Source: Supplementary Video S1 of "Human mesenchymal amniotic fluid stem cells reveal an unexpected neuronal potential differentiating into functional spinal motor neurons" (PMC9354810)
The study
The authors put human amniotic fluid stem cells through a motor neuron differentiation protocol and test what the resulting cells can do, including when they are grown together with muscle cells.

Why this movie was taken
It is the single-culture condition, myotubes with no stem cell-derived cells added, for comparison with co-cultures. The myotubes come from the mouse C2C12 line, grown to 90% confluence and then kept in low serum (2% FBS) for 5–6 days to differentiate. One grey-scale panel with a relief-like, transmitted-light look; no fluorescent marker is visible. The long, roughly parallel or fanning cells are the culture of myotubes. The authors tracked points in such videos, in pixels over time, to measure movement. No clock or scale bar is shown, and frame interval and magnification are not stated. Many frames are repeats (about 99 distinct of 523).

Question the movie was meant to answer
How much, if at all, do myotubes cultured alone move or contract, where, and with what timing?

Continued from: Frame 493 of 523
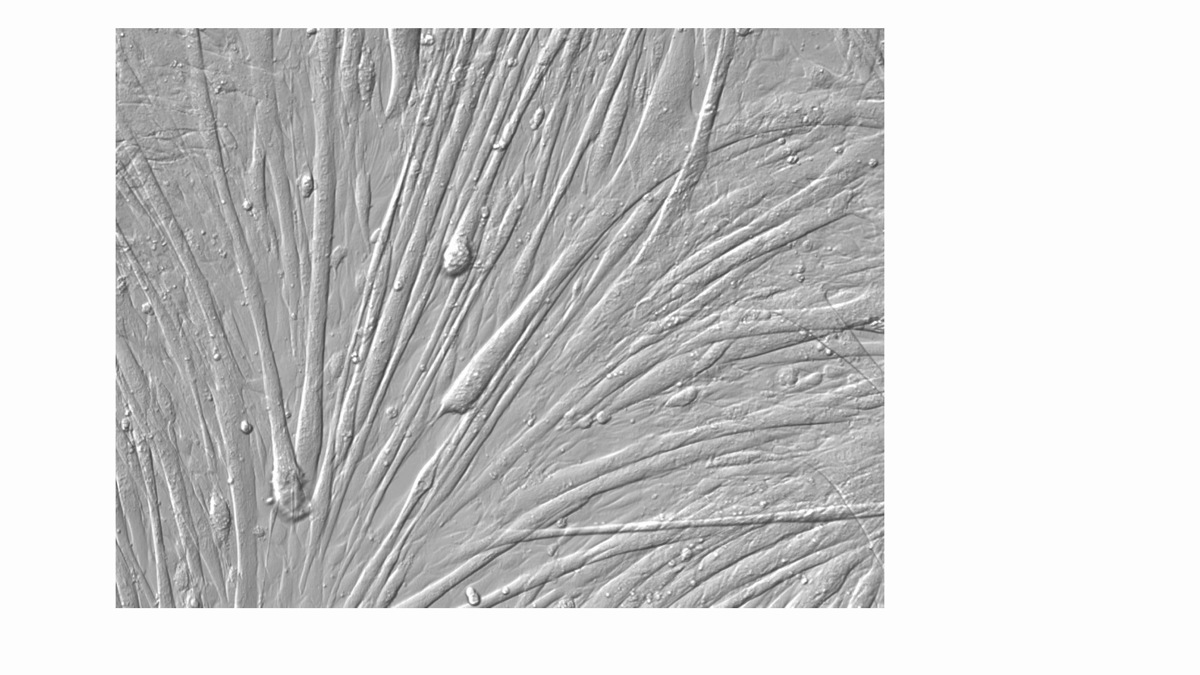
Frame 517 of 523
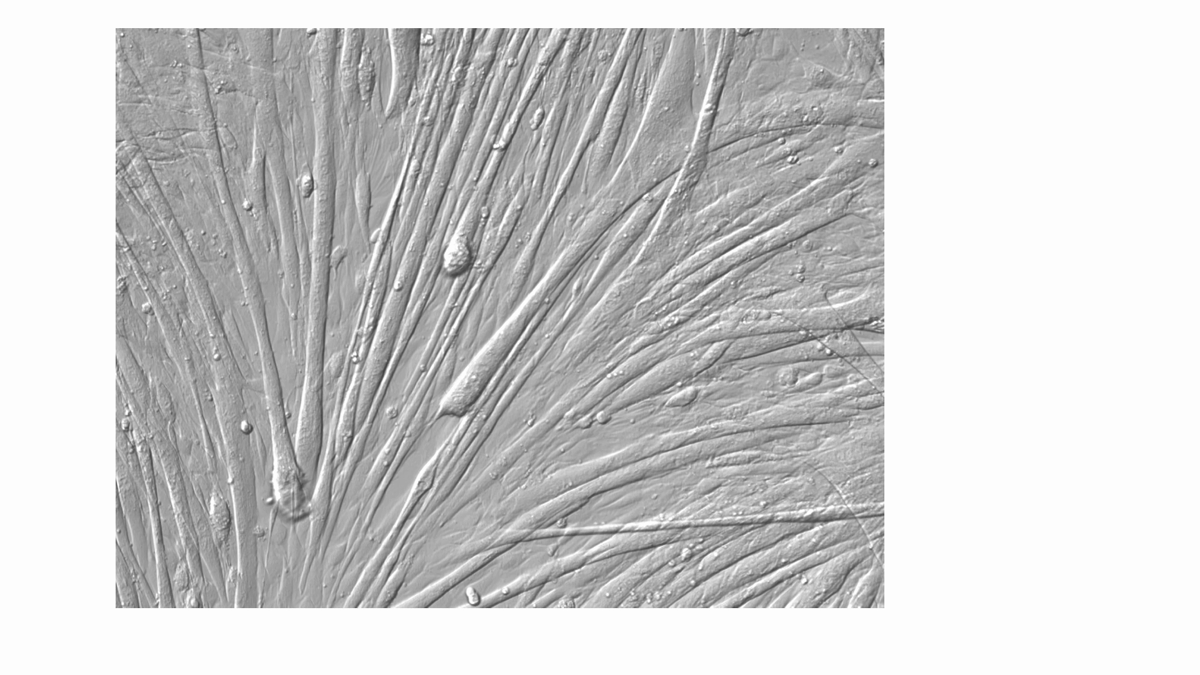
The thick myotube relaxes once more, easing out along its axis toward its tail's attachment. The shoulder of its swollen tip leaves the drawn-back position, passes halfway at about frame 505 and has almost regained its longer length by frame 517. The granules, including the curved ripples near the end, shift with it as one piece, and the limbs at the far end move away from the tip.

The return takes several images and slows as it nears the end, unlike the abrupt pull that preceded it. Calcium removal with recoil of the stretched tail probably sets this slower phase, though neither calcium nor force is measured. The cell reaches nearly the same eased-out position as after earlier beats, so repeated contraction has left no visible lasting shortening.

The other bulbous ends and distant bundles stay still, so drift or general vibration is an unlikely cause and the activity remains local.

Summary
C2C12 myotubes shorten when calcium lets myosin pull on actin, and they lengthen as calcium is cleared and stretched attachments recoil. With no neurons added, one thick myotube here cycles in a way that fits this, although calcium was not measured. Its swollen tip draws back from its tail's attachment, holds, then eases out again, moving by about a tenth of the tip's width. It starts drawn back and has mostly eased out by about frame 20. It then draws back at about frames 56, 105, 159, 214, 268, 323, 377, 426 and 480, and has almost eased out again at 517.

Drawing back is abrupt, complete within one or two successive images, while easing out takes several. Shortening involves most of the cell: as the tip draws back, its curving far limb and a broad limb that seems joined to it move toward the tip in the same image. The bundle beneath the tail is dragged very slightly. The other bulbous ends and distant myotubes show no matching movement, and the active cell neither detaches nor shows lasting contracture.

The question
The movie answers it partly. A myotube cultured alone can move rhythmically. One cell makes nine small pull-backs about 49–55 frames apart, staying more than half drawn back for about two fifths of the time. Frames 1, 57, 117, 221, 331, 391 and 493 show the drawn-back state; frames 39 and 517 are at or near the eased-out state. Distant cells hold still and the two ends approach each other, so drift or general vibration is unlikely. Spontaneous contraction is the best explanation. Each image is held for about six frames, so a cycle spans only about nine images, and the unknown frame interval prevents a rate in seconds. One field cannot say how common such cells are.

The study's second movie, apparently the co-culture, also moves regularly, about 60 frames apart, but far more: displacement spreads over much of the field and is several times larger on screen, although magnification may differ. Extent and size therefore separate these two movies better than rhythm does, and rhythmic movement alone would not prove innervation.

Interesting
First, the even spacing suggests a pacemaker within the muscle, either oscillating membrane voltage or cyclic calcium release. I am sure of the rhythm but not of its source. Calcium imaging with known timing, plus sodium-channel, L-type calcium-channel and ryanodine-receptor blockers, could separate these; a myosin inhibitor should stop the movement but might spare the calcium signal.

Second, the rhythm does not visibly spread to distant or merely adjacent cells, yet the two far limbs move in step with the tip. They are probably branches of one fused cell, though a firmly attached or electrically coupled neighbour is possible. The still cells may be less mature: C2C12 myotubes rarely contract strongly without stimulation, and contractility probably depends on sarcomere assembly (PMC4650824), while some contract spontaneously after longer differentiation (PMC6555731). Calcium imaging across the field, dye filling of the active cell and staining for sarcomeric α-actinin would help.

Third, the swollen tip moves as one piece, with its granules and curved ripples preserved. The movement fades up the cell body behind it, and fades along the tail to almost nothing at the attachment. The body behind the tip is therefore compressed and the tail stretched at each pull, so the tail may act as a return spring. The stretching is measured, but the spring role is a guess. Cutting the tail by laser should slow or reduce the return if it is right.

